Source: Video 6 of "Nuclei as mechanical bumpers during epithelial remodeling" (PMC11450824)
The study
The authors film living early Drosophila embryos during germband extension, when epithelial cells exchange neighbours and the tissue elongates. They ask how the shape and position of nuclei relate to cell shape change, and they perturb nuclei genetically or with drugs.

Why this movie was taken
It shows an embryo injected with colchicine (1 mg/ml in water) to disrupt microtubules; injected embryos were imaged within 10 min of injection. There is a single panel. Nuclei carry RFP:NLS (false-coloured green) and cell outlines carry Spider:GFP (magenta). Imaging was by spinning disk confocal (63x objective), one time point every 15 s, in z-layers 1 µm apart; the depth shown in this movie is not stated. The printed clock, read as h:min:s, runs from 00:00:00 to 00:34:30; how its zero relates to the onset of germband extension is not stated. Scale bar 10 µm.

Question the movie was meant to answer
With microtubules disrupted, what do the nuclei do over time in their position, shape and arrangement within the epithelium?

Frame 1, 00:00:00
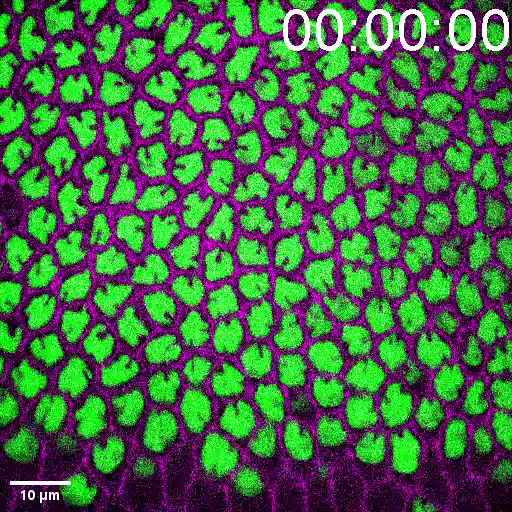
This is the single-layered epithelium of the early Drosophila embryo, made of tall columnar cells with one nucleus each. During germband extension, actomyosin drives these cells to exchange neighbours, while each large nucleus must fit inside a cell that is changing shape. In other work, centrosomal microtubules wrap early nuclei like an inverted basket and help elongate and deform them; as extension begins, nuclei leave a shared apical plane for deeper levels, which needs microtubules [PMC12697561]. Colchicine binds tubulin and blocks polymerisation, so the movie asks whether nuclei still spread in depth, and how they fit if they do not. A perinuclear pool resists colchicine in that work, so microtubule loss may be partial.

At clock zero the tissue is an intact sheet. Spider:GFP outlines closely packed cells, and RFP:NLS, retained in the nucleoplasm, shows nuclei filling much of most cell cross-sections, so there is little lateral room to move. Most nuclei lie at a shared level, but a few are dim or absent from their outlines, especially along one margin, where they probably sit at another depth or the curved embryo tilts the section. Many nuclei are lobed, with one or more sharp notches. Perinuclear microtubules or centrosomes may indent the envelope there; notched nuclei also occur in the study's untreated embryos, so the drug is not needed to explain them.

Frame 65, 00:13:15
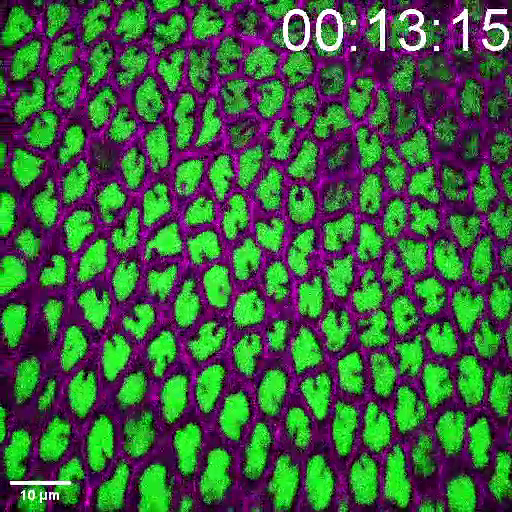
The sheet has been stretching from the sparse margin toward the opposite edge since the first minutes, and the nuclei lengthen with their cells. By now it is about 15% longer along that axis and only a few percent narrower across it, and nuclei have become clearly elongated, most obviously near the margin that started almost empty of RFP:NLS. Tension from a neighbouring tissue probably pulls these cells, and the large nuclei deform with them.

Along that margin, one nucleus that began as a faint spot broadens and brightens, so it rose or sank into the section. Since other nuclei enter there too while those at the opposite corner dim, tilt or focus drift could contribute. Tilt alone explains less well two nuclei, on the side from which cells drift in, that narrow to slivers from about 9 min beside neighbours that keep broad profiles; these individuals are probably shifting in depth. Most nuclei still share one level.

Clefts persist in many nuclei. They may survive microtubule loss, or be kept by the perinuclear microtubules that resist colchicine in other work [PMC12697561].

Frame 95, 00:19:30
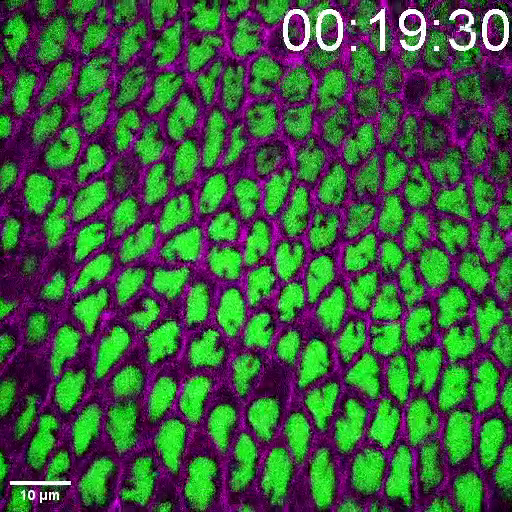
The epithelium has reversed its main strain. From about 13 min it shortens by some 6% between the sparse margin and the opposite edge and lengthens by a similar amount parallel to the margin. This is probably germband extension proper, which would make the margin-parallel axis anterior-posterior. The flow also shears the sheet, so cells and nuclei near the sparse margin lean more obliquely.

Most nuclei keep to this level while the cells reshape. A clear exception is a nucleus-free patch among well-filled cells in the middle of the lower half: it begins by about 14 min, widens over several minutes and is still open. Its neighbours keep broad profiles, so section tilt explains it poorly; more likely a cell whose nucleus lies above or below is widening here. Mitotic release of RFP:NLS is less likely, since its cytoplasm stays dark.

On the side from which cells drifted in, some nuclei shrink further, one to a faint spot. Toward the dim corner, many nuclei regain signal though a few cells stay empty, so part of the earlier dimming was probably tilt or focus drift. Most nuclei stay notched, but one angular nucleus becomes smooth and round by about 16 min, either by reshaping or by presenting a different level to the section.

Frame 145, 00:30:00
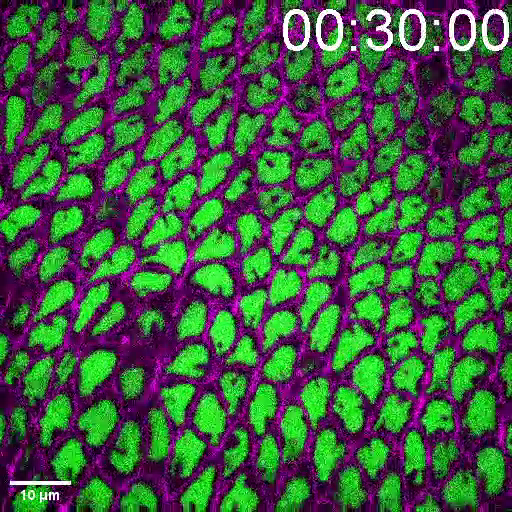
The sheet converges and extends strongly, yet most nuclei remain crowded in one layer. Since 19:30 it lengthens by roughly 13% parallel to the sparse margin and narrows by nearly a fifth across it, while nuclear profiles still cover about two fifths of the sheet. In the study's untreated embryo, filmed the same way, nuclear cover falls to about a quarter over a comparable period as nuclei spread in depth. Colchicine therefore probably limits this dispersal, as microtubules drive it in other work [PMC12697561].

A few nuclei still cross this level in both directions. Toward the sparse-margin side, one notched nucleus shrinks to fragments by about 23 min, then regains a narrow oblique profile. A nearby nucleus fades to a faint spot near 25 min and partly returns, while a third, broad until about 27 min, contracts to a dim crescent. This staggered timing beside steadily broad neighbours argues against focus drift; crowding and cell deformation probably displace them.

Oblique elongation spreads farther into the sheet, but one angular nucleus flattens across that axis, suggesting local squeezing as well as shared shear. Individual clefts persist, so they are stable folds rather than brief ruffling.

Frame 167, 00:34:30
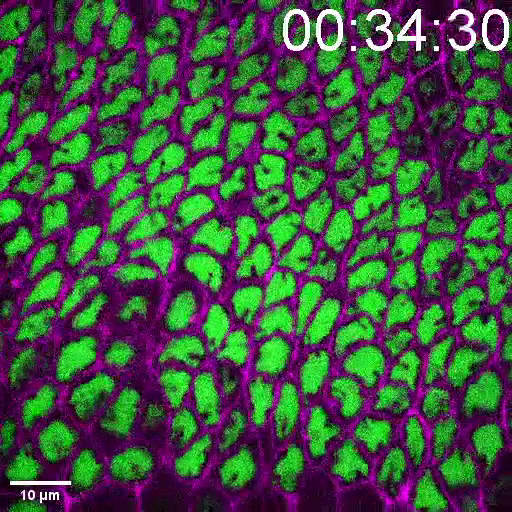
The sheet keeps narrowing across the sparse margin, by roughly a tenth in these minutes, and most nuclei stay packed at this level while a few individuals leave it. In the loosened patch toward the sparse margin, one elongated nucleus narrows steadily from about 31 min and is a faint spot by 34:30. A thin sliver nearby disappears by about 32 min, another oblique nucleus shrinks and dims, and the earlier crescent stays small. Nearby nuclei remain broad, so I still favour separate movements in depth, probably from crowding and cell deformation, over focus drift.

Shape remains changeable: nuclei look increasingly wedged, curved and indented where cells are crowded, and a large one develops a dim interior, either from a deepening fold or because the section now grazes its surface.

Tissue movement also brings in broad, nucleus-free cells at the lower edge. Their nuclei may lie at another depth; mitotic breakdown is possible but not shown.

Overall, under colchicine most nuclei share one level and stay notched. The untreated embryo of this study has emptied many of its cells at its imaged level by a similar clock time, so holding together, not scattering, is the likely effect of the drug.

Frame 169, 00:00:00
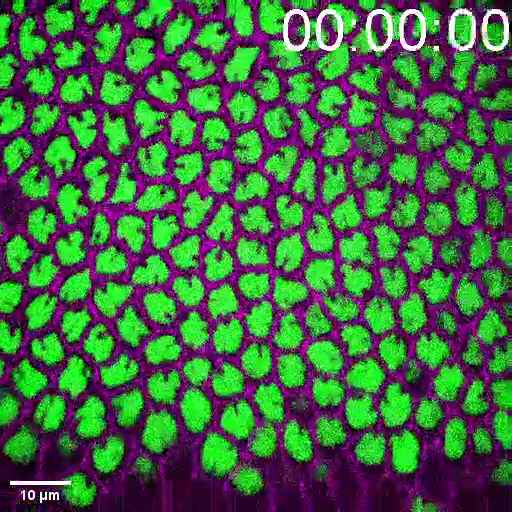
The tissue has not recovered. The clock resets after 34:45 and the starting arrangement returns in a single step, so the recording is replaying; cells could not undo half an hour of shear and depth change at once. In the last real 15 s, to 34:45, nothing changes beyond flicker.

The replay does show the net change. The sheet starts with compact, evenly spaced nuclei of similar size. By the end, many nuclei are stretched obliquely with their cells, and in the loosened patch broad profiles sit beside small or faint ones. Elsewhere nuclei remain crowded side by side at the same level, although the tissue has narrowed greatly between the sparse margin and the opposite edge. Intact outlines show the epithelium still deforming as a sheet.

Indentation has not been lost. A few late nuclei in the loosened patch look smoother, but across the sheet nuclei end at least as notched, wedged and irregular as they began. Crowded nuclei that cannot spread in depth are probably pressed into the shapes of their cells.

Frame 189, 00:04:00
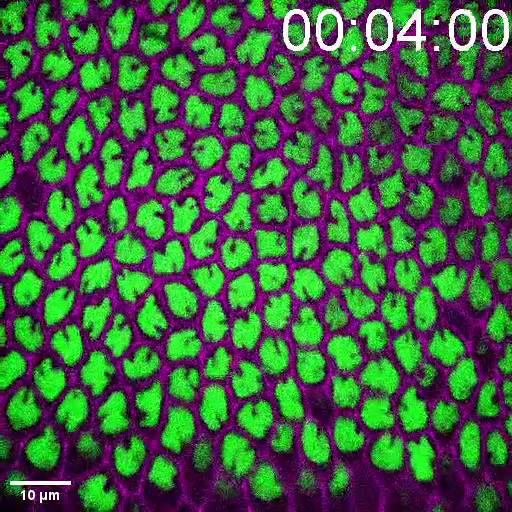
The sheet is already stretching in these first four minutes, replayed here. Cells near the opposite edge move away from the sparse margin by about 3 µm, while those near the margin barely move, so spacing along that axis grows by about 5% and narrows slightly across it. This is the axis that later shortens, so the early stretch is probably dorsal-ventral rather than germband extension itself. In other embryos the ectoderm is stretched dorsal-ventrally by the invaginating mesoderm around the onset of extension [PMC11081494], and a similar pull may act here.

Most nuclei travel with their cells and keep recognisable clefts, although some remodel. One roundish nucleus develops a narrow, notched end within about 2 min, and a neighbour becomes triangular, probably as their cells squeeze them.

Depth differs locally. Two faint nuclei at the sparse margin brighten, while a small faint one farther inside disappears, leaving a dark cell. Toward the opposite corner several nuclei dim together, where tilt or drift remains plausible.

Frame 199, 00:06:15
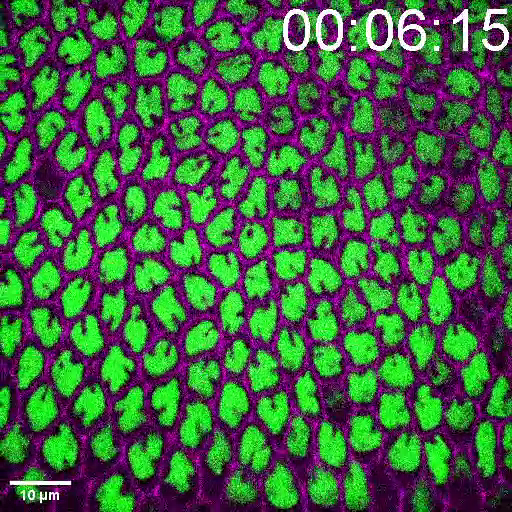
The epithelium stretches a little faster along the axis from the sparse margin to the opposite edge, still probably under a dorsal-ventral pull. Cells at the two ends separate by about another 2 µm in just over two minutes, against about 3 µm over the previous four, and the sheet narrows slightly across that axis. Neighbours stay recognisable, so I cannot point to a clear cell exchange. The sheet also shifts sideways as a whole, carrying nuclei with their cells.

At least four faint nuclei along the sparse margin brighten and broaden together, while several near the opposite corner dim. This opposed, regional change fits tilt or bending of the sheet better than separate nuclear movements. Individual differences remain: farther inside, one dark cell regains only a faint nuclear signal, and another stays empty among full neighbours.

Most clefts persist. One nucleus extends its narrow end into a neck, probably as its cell squeezes it, and holds that shape.

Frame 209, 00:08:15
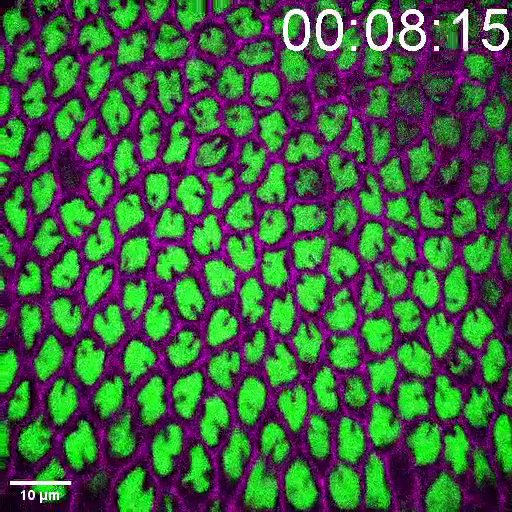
The sheet keeps stretching away from the sparse margin, but more slowly. Cells near the sparse margin and the opposite edge separate by roughly 1 to 2 µm in two minutes, while spacing across that axis shrinks by less than 1%, so the quickening did not last. Nuclei travel with their cells as the whole tissue drifts sideways, and I still cannot identify a clear neighbour exchange.

Several margin nuclei again brighten or broaden while those toward the opposite corner dim, consistent with continued tilt or bending. On top of this, individual nuclei probably change depth: the faint nucleus farther inside now fills much of its formerly dark cell, whereas a central one dims strongly beside bright neighbours. The long-empty cell stays empty.

Most clefts persist. The necked nucleus keeps its thin extension, now more knob-like, and a neighbouring lobed nucleus becomes more compact, probably through local cell squeezing or a changed level of section.

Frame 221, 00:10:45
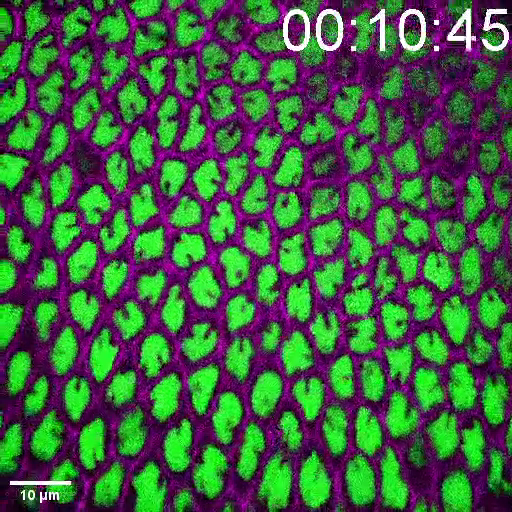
The stretch away from the sparse margin continues, but unevenly. On the side that includes the dimming corner, cells toward the sparse margin and the opposite edge separate by roughly 2 to 3 µm in two and a half minutes. On the other side they separate by only about 1 µm. This gradient adds rotation and shear to the whole-sheet drift, and probably foreshadows the later oblique elongation. Narrowing across the axis is slight.

Dimming spreads inward from that corner while several margin nuclei brighten, including a faint spot that appears in a previously dark cell from about 9:30. Continued sheet tilt explains much of this.

Local squeezing probably adds to the shape changes. The necked nucleus's knob stays joined to its body, and the neck shortens and thickens until the nucleus is one tapered profile, so this is reshaping rather than fragmentation. Its triangular neighbour gains a deeper notch at one end and keeps a notch at the other, and another nearby nucleus gains deep side clefts, while a dim nucleus among bright ones broadens and brightens. Clefts can therefore deepen within minutes, although most persist.

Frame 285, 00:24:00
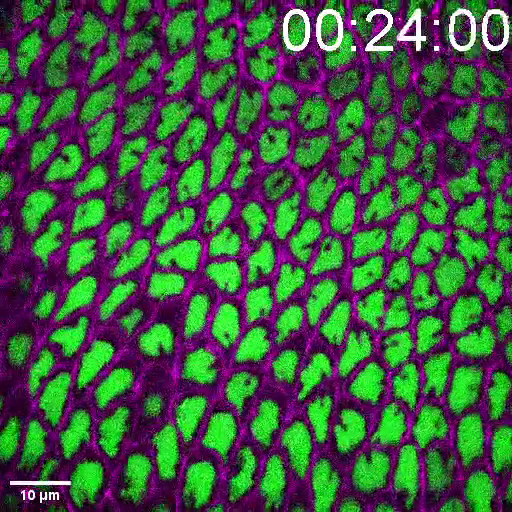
The tissue changes from stretching away from the sparse margin to extending parallel to it. The first stretch fades by about 13 min; the sheet then shortens by roughly 12% between the margin and the opposite edge and lengthens by about as much along the margin, probably germband extension proper. Shear accompanies the switch: on the side away from the dim corner, compact cells tilt and stretch obliquely with their nuclei, most obviously after about 17 min, and several nuclei become smooth spindles.

Nuclear packing loosens locally and then partly recovers, while overall nuclear cover at this level stays nearly constant. In the central patch, a nucleus-free gap opens by about 14 min, is widest near 18 to 20 min, then narrows. A small nucleus at its edge broadens, while its notched, triangular neighbour thins and then rounds up around a dark spot. Reversible changes in nuclear depth or tilt probably explain this, and no paired daughter nuclei appear to support mitosis.

Toward the dim corner many nuclei regain signal together, as sheet tilt or focus drift would produce, but a long-empty cell there still shows only a faint trace.

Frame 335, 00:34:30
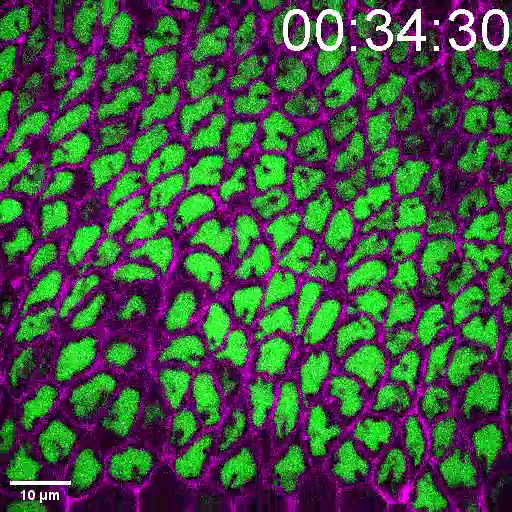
Neighbouring nuclei move through this level in opposite directions, so the loosened patch is rearranging rather than simply emptying. A notched nucleus shrinks to a small crescent between about 27 and 30 min. Just beside it, the nucleus that was only a faint spot grows slowly into a fuller profile by about 33 min, then contracts slightly. An elongated nucleus below them fades from about 31 min. A shared tilt or focus shift would not reverse between adjacent cells, so individual nuclei are probably shifting up or down as their cells deform. Meanwhile the sheet narrows by about a fifth across the sparse margin, and most nuclei elsewhere still crowd into the same level.

The sliver that vanishes near 32 min began as a broader oblique nucleus and had narrowed by about 28 min.

Two nuclei flanking the patch flatten across the oblique axis and curve, probably under local compression, while others remain stretched along it. Near the dim corner, nuclei around the long-empty cell weaken although others farther inside brighten, so tilt alone does not explain that region well.

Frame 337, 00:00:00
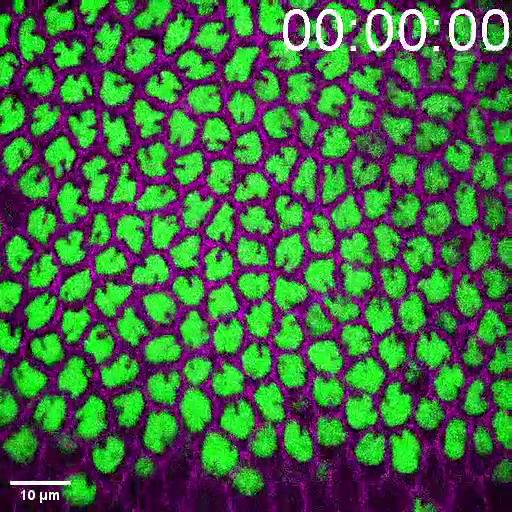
The tissue has not reverted. The recording restarts after 34:45, so the compact sheet at clock zero is its starting state again. In the last real 15 s the cells barely move. The crescent nucleus in the loosened patch looks smaller and patchier, perhaps still leaving this level, but a single step is too little to call.

Set side by side, start and end show that the change is uneven. At first, nuclei nearly fill similar-sized outlines almost everywhere. By the end, several nuclei in the loosened patch occupy only part of broad cells, while nuclei toward the middle of the sheet remain tightly packed and often notched. The patch cells have probably widened at this level as their nuclei shifted in depth. The tight packing is the more general outcome: the study's untreated embryo starts with similar nuclear cover and loses about half of it in half an hour, whereas this sheet loses little after the first ten minutes. Failed spreading in depth probably explains that difference, although one section does not measure depth directly.

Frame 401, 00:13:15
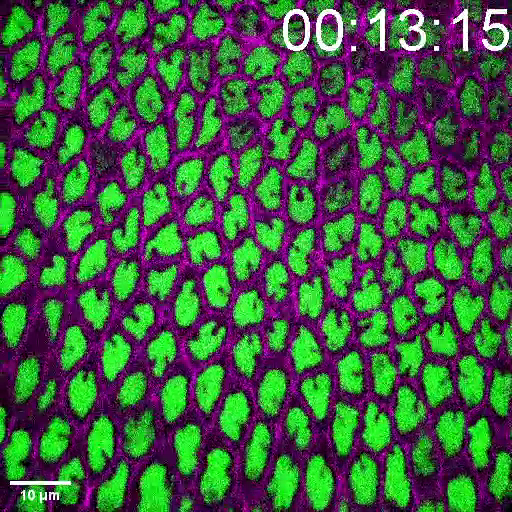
The recording is replaying its first 13 minutes, and following cells across them shows how far the epithelium flows. A long-empty cell travels about 17 µm, mostly parallel to the sparse margin and partly away from it, still holding only a trace of RFP:NLS. Many cells of the loosened patch, including those with the two sliver nuclei, therefore entered after the start, so a start-to-end comparison partly compares different cells.

The sheet also stretches by about 15% from the sparse margin to the opposite edge, narrowing only slightly across. A nucleus near the sparse margin and one deeper in the sheet move from roughly 18 to 23 µm apart, and nearby nuclei lengthen along the same direction, probably as tissue tension stretches their cells before extension along the margin takes over.

One nucleus, barely detectable at first, broadens steadily by about 9 min but stays dim at 13:15 beside bright neighbours. It probably sits at a different depth within its travelling cell, since tilt alone would brighten its neighbours similarly. Nearby, a nucleus with a knobbed neck at 6:30 becomes one tapered profile by reshaping.

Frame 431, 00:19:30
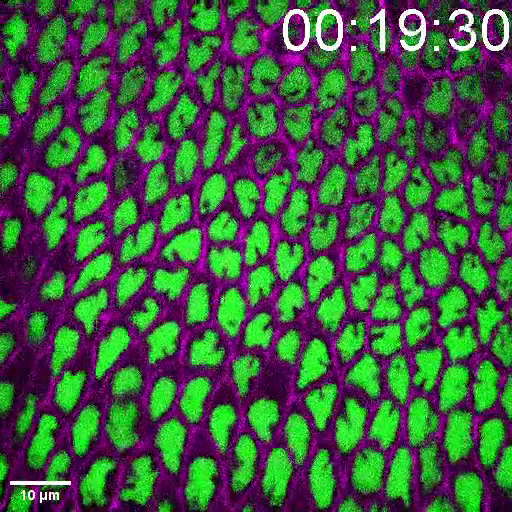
The sheet, still in replay, now converges and extends as it shears. The direction of lengthening has turned: in the lower half, cells at opposite ends of the line parallel to the sparse margin separate from about 50 to 54 µm, while cells near the margin and the opposite edge close by about 3 to 6 µm, undoing part of the earlier stretch. Cells far from the sparse margin still slide along it while those close to it slip slightly back. This opposed flow probably tilts the elongated cells and nuclei.

The nucleus-free patch enlarges as nuclei above and below it move from roughly 9 to 12 µm apart. Local cell widening probably exposes cytoplasm while its nucleus lies at another depth.

Farther from the sparse margin, one nucleus narrows to a sliver while the dim nucleus beside it regains signal, so tilt alone cannot explain both. Near the patch, a blocky nucleus becomes triangular, and farther in another keeps a deep transverse cleft, suggesting that local squeezing reshapes nuclei without erasing all folds.

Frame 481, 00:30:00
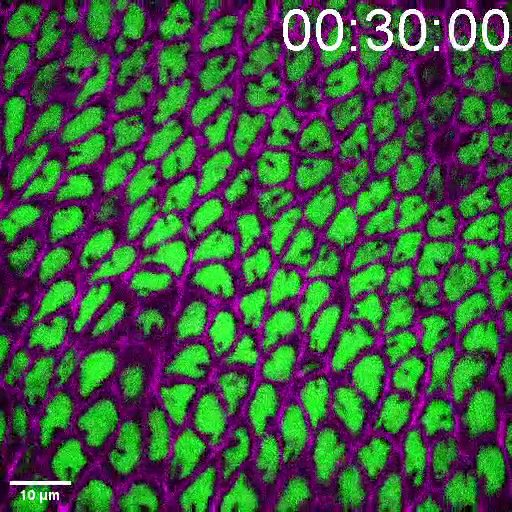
The sheet keeps converging and extending while single nuclei in the loosened patch cross this level on their own schedules. Between the long-empty cell near the dim corner and the notched nucleus that becomes the crescent, spacing parallel to the sparse margin grows by about 7 µm, to roughly 50 µm, and spacing between margin and opposite edge shrinks by about 13 µm, to roughly 30 µm. That flow carries the oblique elongation inward.

In the patch, a broad nucleus dwindles to a faint spot by about 25 min, then partly refills, while its large dim neighbour becomes bright and full over the same minutes. Opposite changes in adjacent cells point to separate movements in depth, probably pushed by cell deformation. They stay exceptions: nuclear cover of the sheet hardly changes, where the untreated embryo of this study loses it steadily.

Toward the dim corner, a second cell near the long-empty one loses nearly all RFP:NLS by about 28 to 30 min, where local tilt remains possible.

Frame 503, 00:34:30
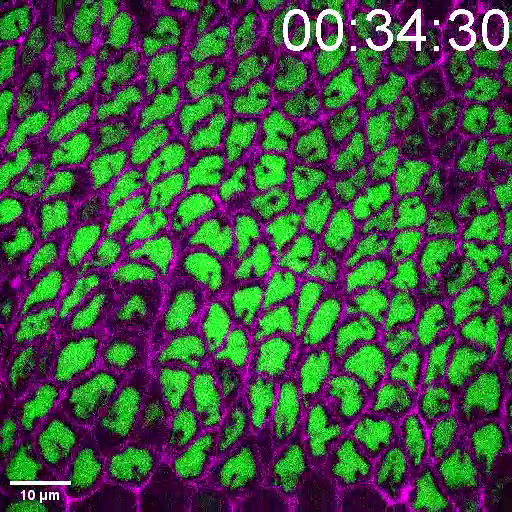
The sheet narrows strongly between the sparse margin and the opposite edge, and this convergence brings new cells in at its lower edge. Between a ring-like nucleus in the middle and the once-faint nucleus in the loosened patch, spacing across the margin falls from about 35 to 30 µm, while cells spread about 2 µm apart parallel to it. This ongoing germband extension is probably what squeezes the nuclei.

Depth shifts stay cell by cell. The elongated nucleus fades steadily to a trace, and beyond the patch a triangular nucleus dims from about 31 min beside bright neighbours. The once-faint nucleus keeps filling until about 33 min, then contracts to a small round profile.

The incoming nucleus-free cells form a continuous row of broad outlines, so they probably reflect a tissue boundary or regional depth difference rather than isolated slippage. Tissue shape change thus continues under colchicine with most nuclei still side by side in one layer, wedged and indented. Compared with the study's untreated embryo, where many cells empty at the imaged level, this points to nuclei that deform because they cannot spread in depth.

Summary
In the germband epithelium, each tall cell holds one large nucleus, which must fit inside as the sheet is reshaped. Under colchicine the sheet stays continuous and deforms in two phases. At 00:00 compact, mostly notched nuclei nearly fill similar-sized Spider:GFP outlines at one level. Until about 13 min the sheet stretches by some 15% from the sparse margin toward the opposite edge, probably a dorsal-ventral pull. By 08:15 nuclei fill the initially empty margin as a group while those toward the opposite corner dim, probably through tilt or bending. From about 13 to 15 min the axis turns: the sheet lengthens parallel to the margin and narrows across it, probably germband extension proper, and shear tilts cells and nuclei obliquely. Between two tracked cells, spacing grew by about 7 µm along the margin and shrank by about 13 µm across it from 19:30 to 30:00, although I identified no clear neighbour exchange. A nucleus-free gap opens near 14 min and narrows by 24 min, and after 24 min some adjacent nuclei enter and leave the section separately. Yet overall nuclear cover stays nearly constant to the end. The clock restarts after 34:45; later returns to zero are replays.

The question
With microtubules disrupted, most nuclei stay packed in a common layer while the tissue extends, and they change shape instead of spreading in depth. Nuclear profiles cover about 47% of the sheet at 00:00, 41% by 13 min and still about 41% at 34:30. In the study's untreated embryo, filmed the same way, cover falls from 48% to about 25% and the number of profiles halves by about 31 min. Other work finds that nuclei normally leave the common apical plane at the start of extension and need microtubules to do so [PMC12697561], which fits. Shapes go from compact and lobed to stretched, wedged, curved and indented. A few nuclei still shrink, vanish or return, and spacing is loose in one patch but tight centrally. The limits are one section, one embryo of each kind and no microtubule label; some perinuclear microtubules resist colchicine [PMC12697561].

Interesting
1. Clefts persist under colchicine, and nuclei end at least as indented as they began, some ring-like (34:30). Clefts may be stable folds, be kept by colchicine-resistant perinuclear microtubules, or deepen as crowded nuclei are squeezed. I am confident they persist, unsure of the cause. Test with lamin and microtubule labels in full z-stacks.

2. Adjacent nuclei in the loosened patch shift through the section in opposite directions, especially from 24 to 34 min, so crowded neighbours may displace one another without active dispersal. I am moderately confident of the separate shifts and less so of crowding. Test by tracking nuclei and cell shapes in 3D, with smaller nuclei or reduced myosin activity.

3. Stretched nuclei share their cells' oblique axis, while others flatten and curve against neighbours (34:30). Nuclei held in one layer may yield passively to tissue strain, or resist and slow it. The association is clear, the causal direction unknown. Test by making nuclei stiffer or rounder under colchicine and measuring cell and nuclear strain together.

